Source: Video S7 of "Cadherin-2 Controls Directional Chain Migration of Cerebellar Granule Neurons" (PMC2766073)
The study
The authors film granule cells in the cerebellum of living, anaesthetised zebrafish embryos and test what the adhesion molecule Cadherin-2 does in their migration, using mutants, temporally rescued mutants and cell transplantation.

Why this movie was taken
It is the wild-type control for the transplantation experiments. Five to 20 cells from gata1:GFP wild-type donors were moved into wild-type hosts at about 4 hpf. GFP marks donor-derived granule cells; host cells carry no GFP. One cerebellar lobe is shown, as confocal projections in dorsal view. The dashed line marks the midbrain-hindbrain boundary (MHB, anterior) and the solid line the upper rhombic lip (URL, where granule cells originate). A clock gives hours post fertilisation (hpf), starting at 51 hpf; frame interval and scale are not given. The movie also shows manual tracking of individual donor cells, one colour per cell, ending with coloured tracks and arrows on black. Colours only tell cells apart.

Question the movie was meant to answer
How do wild-type donor granule cells move in a wild-type host cerebellum, and what paths do individual cells take?

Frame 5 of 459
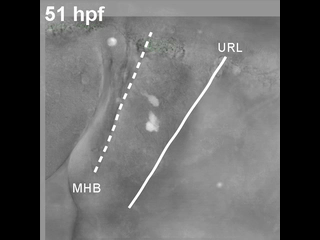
Cerebellar granule neurons are generated at the upper rhombic lip (URL), the germinal edge at the back of the cerebellar lobe. From other zebrafish work, they typically leave it and migrate anteriorly through the tissue toward the midbrain-hindbrain boundary (MHB). A migrating neuron usually extends a leading process, anchors it to its surroundings, and pulls its nucleus and soma up behind. Cadherin-2 is a candidate for that grip: it binds Cadherin-2 on neighbouring cells and couples through catenins to actin, so contacts must hold yet be continually remodelled. Here donor and host are both wild type, which sets the normal behaviour against which altered Cadherin-2 can be judged. The mosaic makes individual paths readable, because the surrounding host cells, though unlabelled, still fill the tissue.

At 51 hpf a few GFP-positive donor cells already lie between the URL and MHB, so they have probably left the lip, although their earlier route was not filmed. One has a tapered soma and a thin process pointing roughly toward the MHB, consistent with anterior polarisation. Just beside it, two or more donor cells are closely apposed; adhesion, shared ancestry or overlap in the projection could each explain this. A single frame cannot show whether any of them is moving.

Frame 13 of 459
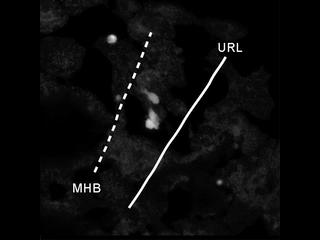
The donor granule cells have not measurably advanced: the tapered neuron and the closely apposed group beside it keep the same positions relative to each other and to the other bright spots, so the slight common shift is not migration. The transmitted-light view of host tissue has been removed, leaving fluorescence alone, and this may even be the same time point.

GFP fills the upper neuron's soma and its short process, which still points toward the MHB, supporting the anterior polarity noted earlier. In the neighbouring group, one cell is also elongated, but its axis is turned by roughly 30° from the first neuron's, so that it points more along the MHB than straight at it; another looks rounder. The donor cells may therefore differ in how, and in which direction, they are polarised. In other migrating neurons, the leading process explores while the soma waits, then the nucleus is pulled forward in steps; whether these cells are in such a pause cannot be judged yet. The faint patchy signal elsewhere is probably background or autofluorescence, since host cells carry no GFP.

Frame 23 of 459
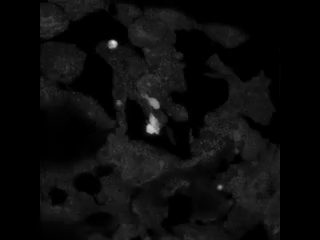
The donor granule cells show no detectable migration or change of shape. The tapered neuron, its neighbouring group and the isolated bright spots all shift together by the same amount, so their relative positions are unchanged. The neuron's process still points toward the MHB, and the contacts within the group look the same. This may still be the starting time point, so the stillness cannot be read as a migratory pause or as firm adhesion.

With the boundary lines gone, faint signal can be followed through much of the tissue, including areas outside the cerebellar lobe. That supports the earlier reading of background or autofluorescence rather than many dim donor neurons. The isolated round spots, one of them beyond the MHB, have no visible process. They need not be granule neurons: gata1 is best known as an erythroid gene, so donor blood cells are one possibility, as is cell debris.

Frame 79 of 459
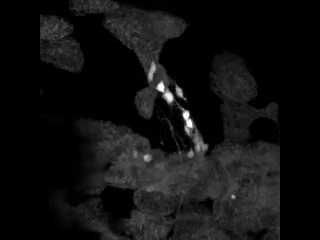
The donor granule cells are now migrating, on an oblique route that leads both toward the MHB and along it, and the compact group has become a slanting stream. By about frame 47 the foremost cells had reached the MHB as drawn at 51 hpf; from then on the front shifted mainly along it. Round spots near the boundary slide the opposite way and the one behind the lip barely moves, so simple tissue drift does not explain the advance. More GFP-positive somata are visible, probably because new ones left the lip, though brightening GFP or cells entering the imaged depth could contribute.

The group first sprouted fine processes, then split as some somata advanced while others stayed behind. The first lead neuron stretched, contracted and then resolved into two somata. Division is possible, because in other zebrafish work granule progenitors still divide on the way to the MHB (PMC10368569), but two overlapping cells separating would look alike. Movement was not all forward: one dim soma slipped back to rejoin followers, and others faded beside the boundary, perhaps moving deeper.

One advancing soma trailed a fine branched process, and the long fibres beside the stream run back the same way, so they are probably trailing processes or young axons. Several spindle-shaped somata now lie end to end, which fits neurons following or gripping one another, perhaps through Cadherin-2, not visualised here; a shared host substrate could also align them.

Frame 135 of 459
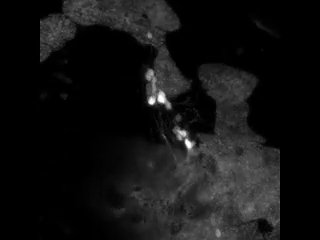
The donor granule cells keep moving obliquely forward from the URL side, but discontinuously. Forward and trailing groups are first separated by a gap, which one bright soma crosses to merge with the forward group. Elongated cells later bridge it to form an almost unbroken chain, another spindle passes alongside the long fibres into the forward group, and the gap reopens as somata gather there. The frontmost somata gain little net ground, so cells behind seem to be catching up with slower or paused leaders.

Many somata are spindle-shaped while the gap is bridged and rounder and clustered afterwards, consistent with the stepwise soma advance seen in other migrating neurons. Repeated contact and separation would require adhesions that hold yet can be released; Cadherin-2 could supply them, but it is not visualised here.

A thin process from the front cells reaches ahead, closer to the line of the MHB drawn at 51 hpf than across it, probably exploring or anchoring ahead of the soma. If so, the next moves at the front would run along the boundary. The long fibres toward the lip persist, strengthening the trailing-process or axon interpretation. The reshaping faint patches may reflect tissue shift or imaging depth, so they make a poor reference for measuring migration.

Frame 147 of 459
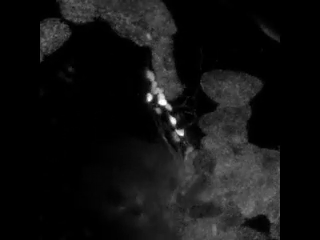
Trailing donor granule neurons are closing the gap toward the MHB while the leaders hold their ground. The bright soma nearest the URL moved forward into the small cluster ahead of it, and the two bright cells became hard to tell apart. A single spindle then appeared, with a tapered process pointing anteriorly, and that process thickened before two bright somata separated along the same line, one now close behind the forward group. Process first, bulk afterwards is what a soma pulled into its leading process would look like. Because two bright cells were present beforehand, this is more likely one passing or leaving the other than a division, though the projection hides the overlap.

The frontmost somata barely advance but shift and reshape, so the pause is not inactivity. A dim cell emerged beside them, perhaps from behind a neighbour or from another depth. The trailing pair's brief contact and release again fits renewable adhesion, though Cadherin-2 itself is not visualised.

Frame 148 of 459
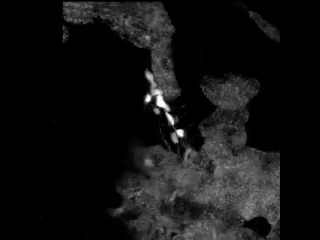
The bright granule neuron just behind the forward group has stretched along the oblique line of the stream. Its compact soma is now a spindle whose tapered front nearly touches the rearmost forward cell, while its back is joined by a thin strand to the bright soma nearer the lip. That soma has hardly moved. This fits a neuron reaching into its next step, with the bulk of the soma yet to follow. The strand could be the front cell's trailing process or the rear cell's leading process; either way, it probably keeps neighbours in contact as they separate, a place where Cadherin-2 could act, though it is not visualised here.

The abrupt change in the surrounding faint tissue, with fibres beside the stream fading and a round spot appearing near the lip, is probably a refocused or re-centred stack rather than tissue movement. The dim cell newly visible beside the spindle may therefore have been at another depth, and the apparent fusion of forward somata may be overlap.

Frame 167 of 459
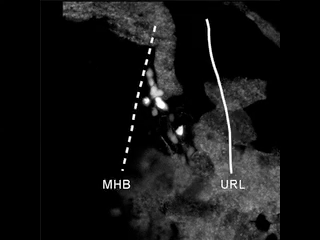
The stretched granule neuron has completed its step: its soma swung quickly into the rear of the forward group, then stopped. There it sat as a distinct rounded body before becoming inseparable from its bright neighbour, probably by overlap or close packing. The strand to the soma nearer the lip is no longer visible, and that soma did not follow, so the link, if real, was released or thinned rather than towing it. The rear soma has instead become angular, with a point facing anteriorly, perhaps preparing its own advance.

The boundary lines, now redrawn, give a likely reason why the leaders gained so little ground: they stand on the cerebellar side of the MHB in a row roughly parallel to it, with none clearly beyond. The line itself lies nearer the lobe's centre than at 51 hpf, by about one to two soma widths at the leaders' level, so growth or re-centring accounts for part of their closeness. In other zebrafish work early lip-derived neurons turn ventrally here, and granule cells follow a similar path but stay in the cerebellum (PMC10368569), so the boundary probably redirects or limits advance. The dim somata behind the rear neuron could be later migrants, although they are still about as near the MHB as the lip.

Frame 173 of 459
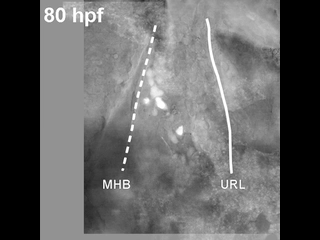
The donor granule neurons do not move or change shape over this interval. The frames probably hold the final time point, so this stillness says nothing new about stopping at the MHB. The clock now reads 80 hpf, so about 29 hours have been filmed. If sampling was even, neighbouring movie frames are roughly 12 minutes apart, so the "quick" step I described earlier was quick only relative to the long waits around it.

The restored transmitted-light view shows unlabelled host tissue filling the spaces around the GFP-positive cells, so they migrated through populated cerebellum and could have gripped host cells as well as each other. A crease in that tissue runs close to and just anterior of the drawn MHB, and the leaders sit behind it, some strung out roughly parallel to the boundary. This supports a real tissue border limiting anterior advance. One bright soma still lies between lip and boundary, so arrival is staggered.

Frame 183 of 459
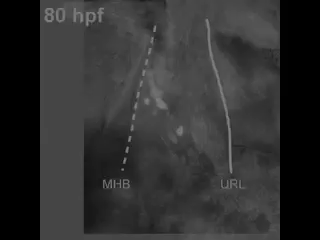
The donor granule neurons do not move or change shape: the forward group keeps its arrangement just behind the MHB, and the angular soma nearer the lip has not followed. Host tissue, GFP-positive cells and the drawn boundaries all dim together while the clock stays at 80 hpf, so this is the sequence fading out, not loss of GFP or cell death.

The stillness therefore adds no evidence that the leaders have stopped for good. The 80 hpf arrangement shows where cells ended up but not how each got there: neighbours at the boundary could have arrived by direct runs, by repeated pauses, or by turning along the MHB. Following individual cells would be needed to separate these, and to test whether the stream kept a shared direction or only looked coherent because its members overlapped.

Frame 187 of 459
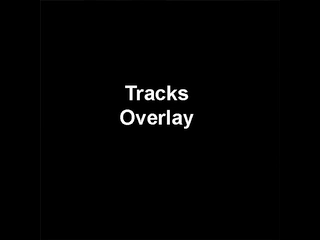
The granule neurons show no new behaviour here: the 80 hpf arrangement, with the forward group just behind the MHB and one bright soma still nearer the lip, fades out unchanged and gives way to a title announcing the tracks overlay.

The tracks should help with what the unlabelled stream left open. If cells migrate independently on a shared directional cue, their paths should point the same way but start and pause at different times. If contact between neighbours coordinates them, cells that touch should tend to turn and speed up together. Tracks bending along the MHB would suggest that the boundary redirects cells, whereas tracks simply ending there would fit arrest. Tracking will probably follow somata, so it would miss leading processes exploring during a pause. Movement in depth is flattened, tissue drift can add to apparent migration, and identities are least certain where cells overlapped in the forward group.

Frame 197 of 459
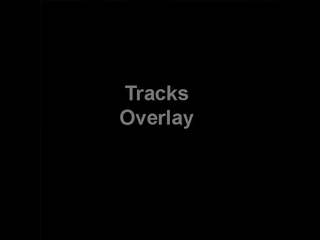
No granule neurons are visible over this interval: only the title announcing the tracks fades, so it adds no evidence about migration, pausing or arrest at the MHB. If the tracked sequence replays the same donor cells, agreement with the first showing will not be an independent repeat. It can only resolve who went where.

The tracks could also supply something the 29 filmed hours do not, the time a single neuron takes to migrate. Some donor cells had already left the lip when filming began, and at least one had not reached the boundary at the end, so the transit time of any one cell remains unknown.

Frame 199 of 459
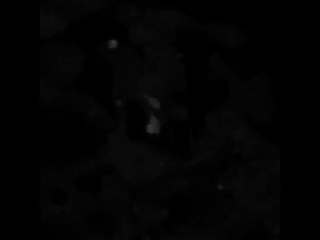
The donor granule neurons are back in their starting arrangement, so this is the first recording beginning again rather than a new stage or a second embryo. The tapered neuron has its short process toward the MHB, and the closely apposed group lies beside it, displaced mainly along the boundary and only slightly farther from it. Their dimness is the sequence fading in, not low GFP expression.

No tracks are drawn yet, so nothing new is known about individual paths. The starting point still matters: these few cells are already polarised or in contact before the filmed migration, while more GFP-positive cells appeared later. Tracks that begin here should show whether this lead neuron stays in front or is overtaken. Tracks that begin later near the URL would support new departures from the lip, though cells brightening or entering the imaged depth could look similar.

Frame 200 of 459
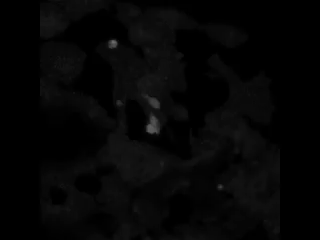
The donor granule neurons neither move nor change shape here. All the GFP-positive cells and the faint tissue brighten together as the replay fades in, so the rise is not increased GFP expression.

The clearer view does sharpen the starting state. In the group beside the lead neuron, the elongated cell tapers toward the lead neuron's rear, while its rounder partner sits against its broad base, away from the lead neuron. A dark gap still separates that tapered tip from the lead soma. The two polarised cells both lean toward the MHB, but not equally: the lead neuron points nearly straight at it, the other about halfway between toward it and along it. They are also without a visible contact, although a process too thin or dim to see could bridge the gap. That is compatible with each cell reading a common cue or gripping unlabelled host cells, and it means that donor-to-donor contact need not be what first oriented them. The tracks have not yet appeared.

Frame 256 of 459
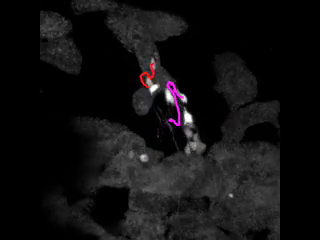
The donor granule neurons share an oblique heading, partly toward the MHB and partly along it, but travel on individual schedules. A forward cell makes the first short, curved track and ends at the MHB as drawn at 51 hpf. Meanwhile three cells starting between mid-lobe and the lip make short hooks and sideways jogs, their somata rounded and gaining little ground. They then run nearly straight, at about 45° to the most direct line to that boundary, so slow local wandering precedes directed migration, perhaps while a leading process finds a grip.

Two of them start apart and converge on one corridor, while the third runs alone on a parallel line. A common cue or host substrate explains this most simply, although donor contact could still assist the converging pair. At the front, the lone runner hooks back and sideways further than the nearby drift, and another cell loops and then moves on along the boundary. Both keep moving, which suggests local searching or redirection rather than immediate arrest. The looping track begins only as the first lead neuron resolves into two somata, so which cell it follows before that is unknown.

More donor somata appear behind them, so my single "stream" was probably successive migrants rather than one group stretching. Tracks that vanish do not mean cells died.

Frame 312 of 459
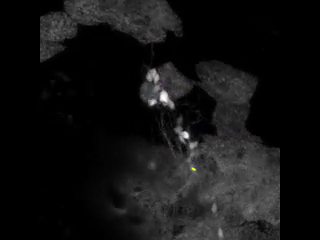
The granule neuron that ran alone toward the front keeps moving but gains little ground. After its nearly straight run and first hook, its track doubles back and forth over about two to three soma lengths, then ends with a short move toward the MHB before the annotation stops part-way through this interval. This neuron looks held locally near the front rather than redirected steadily along the MHB, though tissue drift probably adds some of the jitter. It may be remaking its contacts without finding a route onward.

The cells behind do not share this phase. One soma crosses from the rear group into the forward group early on, elongated cells later nearly bridge the gap while a spindle passes beside the long fibres, and the gap reopens while a bright rear soma mostly waits. Long fibres still extend from the forward group toward the lip as its somata stay put, strengthening the trailing-axon reading.

A new track now starts further back than any earlier one. With the loss of the earlier tracks reflecting only the annotation, this fits staggered departures, although its own cell is barely visible.

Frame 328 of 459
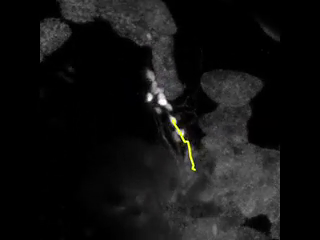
The tracked granule neuron now overtakes neighbours on its way toward the MHB, which helps settle a point the first showing left open. It begins as a faint elongated body deep among unlabelled tissue, makes a small hook, runs quickly to the rearmost visible soma and brightens, then slows as it reaches the bright cluster ahead. There the track jogs sideways by roughly a soma width, and the neuron moves on in line with the forward group as a spindle, leaving other donor somata behind it. This favours one cell passing another, as suggested earlier, over division. It overlaps a neighbour twice, however, first the rearmost soma and then the cluster, and an identity swap could hide at either place.

The slowing and sidestep suggest that the neuron detoured around a neighbour or transferred onto its path, then released contact. Cadherin-2-dependent grip could permit this if it is remodelled, but it is not visualised here. The forward group rearranges without advancing much, so an onward run by one cell does not require its leaders to move.

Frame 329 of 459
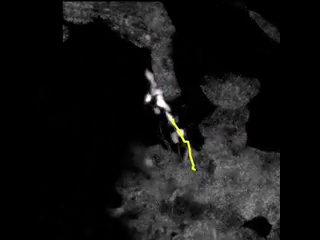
The tracked granule neuron is beginning its next step toward the MHB by lengthening before its soma has fully moved. Its front becomes a longer taper that nearly reaches the rearmost forward cell, and the bright bulk shifts only slightly, while the track gains almost no length. This is the same stretch seen in the first showing. The track now identifies the stretching cell as the one that started furthest back and apparently passed its neighbours, so one neuron alternates runs, slowing and renewed extension. Its leading end has probably gripped ahead while the rear still resists, though neither adhesion nor force is visible.

The bright soma it passed stays put, so the group is not advancing together. The track covers the strand I described between these two cells, so a trailing link cannot be rechecked here. The surrounding tissue changes abruptly, as before, consistent with a re-centred stack; the apparent merging of forward somata may therefore be overlap.

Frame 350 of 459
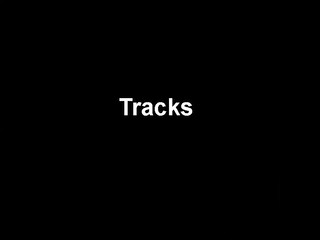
The tracked granule neuron completes its step: its bulk follows the extended front into the rear of the forward group, then nearly stops. The track adds about a fifth of its length in one quick move, bending slightly sideways off its previous line, and afterwards only kinks at its tip. Its soma is still distinguishable at the rear of the cluster, then merges with its bright neighbour. This ties stretch, advance and halt to one neuron, as expected if a gripped leading process draws the soma forward until the rear releases. The crowded neighbours, or the nearby MHB, probably limit its next move.

The soma it passed remains behind, changing from rounded to angular with an anterior point. With the track removed, no bright strand joins it to the forward group, supporting the earlier view that any link thinned or was released, rather than towing it. Fine fibres toward the lip persist. The dimming and title that follow are editing, not a cell response.

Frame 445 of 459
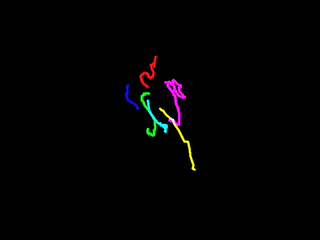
Donor granule neurons share a broad oblique heading from the URL side, toward the MHB and along it, but each follows its own schedule and route. One forward cell had nearly finished a short, curved path while three cells behind it were still hooking locally. Those three then ran forward, two of them converging on one corridor. The last migrant began furthest back, after the early runs had ended, and covered the greatest net distance almost directly. It crossed near the lone runner's starting place but took a different heading, so these neurons probably share a directional cue rather than one fixed rail.

The anterior ends differ too: one cell loops and goes on, one hooks sideways, and the lone runner shuttles back and forth over so much ground that its total path is the longest of all. Entry to the forward region therefore seems to change movement without one common turn or stop, although drift may contribute. Such variety implies contacts that are repeatedly made and released, plausibly through Cadherin-2. These tracks reorganise the same cells' data and are not independent confirmation.

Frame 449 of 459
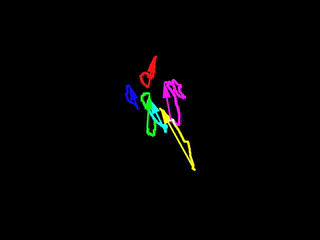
The six tracked granule neurons share a general bearing but do not all head for the MHB. The arrows joining the start of each track to its end lie within about 45° of one another, although the tracks hook, loop and double back. Measured against the MHB as drawn at 51 hpf, however, they run about 40° to 85° off the shortest way to it. The late migrant gains most toward the boundary, the middle cells gain some while moving as far or farther along it, and the foremost looping cell travels almost parallel to it. Local wandering thus rarely reverses a neuron's bearing, which suggests that its polarity is repeatedly reset by a shared tissue cue or substrate, while progress turns into travel along the MHB at the front.

Directness varies widely. The late migrant's path barely exceeds its arrow. The lone runner's arrow is about half as long, and its shuttling makes its path nearly three times its net advance.

If Cadherin-2 contacts help maintain heading, their loss should scatter such arrows; if they mainly provide traction, it should shorten them. Arrows carry no timing, and shared drift could tilt them all.

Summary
Granule neurons arise at the upper rhombic lip (URL). Known from other work, they migrate toward the midbrain-hindbrain boundary (MHB), and in general migrating neurons must make grips that hold and release. At 51 hpf a few polarised or touching donor cells already lay between the two. More somata then appeared behind them, consistent with staggered departures, and cells advanced by local wandering, runs, pauses, some backward moves and renewed stretching. The foremost cells reached the MHB as drawn at 51 hpf at about 56 hpf, if frames are evenly spaced at about 12 minutes; afterwards the front shifted mainly along it. One late neuron apparently passed its neighbours, lengthened, and then drew its soma into the forward group at about 77 hpf. By 80 hpf leaders stood in a row just on the cerebellar side of the MHB, while one bright soma lagged. Cadherin-2 was not visualised, so its role as the grip is inference.

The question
Partly answered. Wild-type donor neurons migrate individually and intermittently on similar, oblique headings: toward the MHB and along it. The six net arrows span about 45°, and lie about 40-85° off the shortest way to the 51 hpf MHB (frame 449). All end closer to that line, but the gain ranges from large to slight; against the 80 hpf lines in the final frames, the foremost arrow runs parallel to the boundary. The late migrant is nearly direct, while the lone runner's path is almost three times its net advance. Six cells in one embryo, flattened depth, overlapping somata, drift, a boundary line that itself shifts and no scale leave true speeds, turns and identities uncertain. The tracks replay the same recording. A wild-type control alone cannot show what Cadherin-2 does; in the companion recording of Cadherin-2-deficient donors in a wild-type host (Video S8), four of six arrows point back toward the URL side, so the common bearing seen here is what that test loses.

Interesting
Net movement near the front often runs along the MHB rather than into it (frame 449), probably laterally, judging from the labelled wild-type recording with the same layout (Video S4); Video S2 is likewise described as migration toward and along the MHB. In other work early lip-derived neurons turn ventrally at the MHB, and granule cells take a similar path but remain in the cerebellum (PMC10368569). The boundary might redirect neurons, or a second cue might act there. Moderate to high confidence in the direction, low in the cause. Tracking with a labelled MHB and host nuclei in three dimensions would test it.

The first lead neuron resolves into two somata (frames 45-54), and one track starts as they part. This could be a dividing progenitor or two overlapping cells. Low confidence; a nuclear label would decide.

One neuron apparently passes a bright neighbour with a sidestep, and the neighbour stays behind (frames 312-350). Donor contact may be exchanged without coupling the two cells' movement. Moderate confidence; an identity swap is possible where it overlaps its neighbours. Differently labelled donors with tagged Cadherin-2 would show whether contacts assemble and release.

An advancing soma trails a fine branched process (frames 62-68), and similar fibres later extend from the forward group while somata stay put (frames 147 and 312). They are probably trailing axons, perhaps also substrates for later cells. Moderate confidence for axons, low for guidance. Single-cell membrane labelling with an axonal marker, then laser cutting of fibres, would test both.

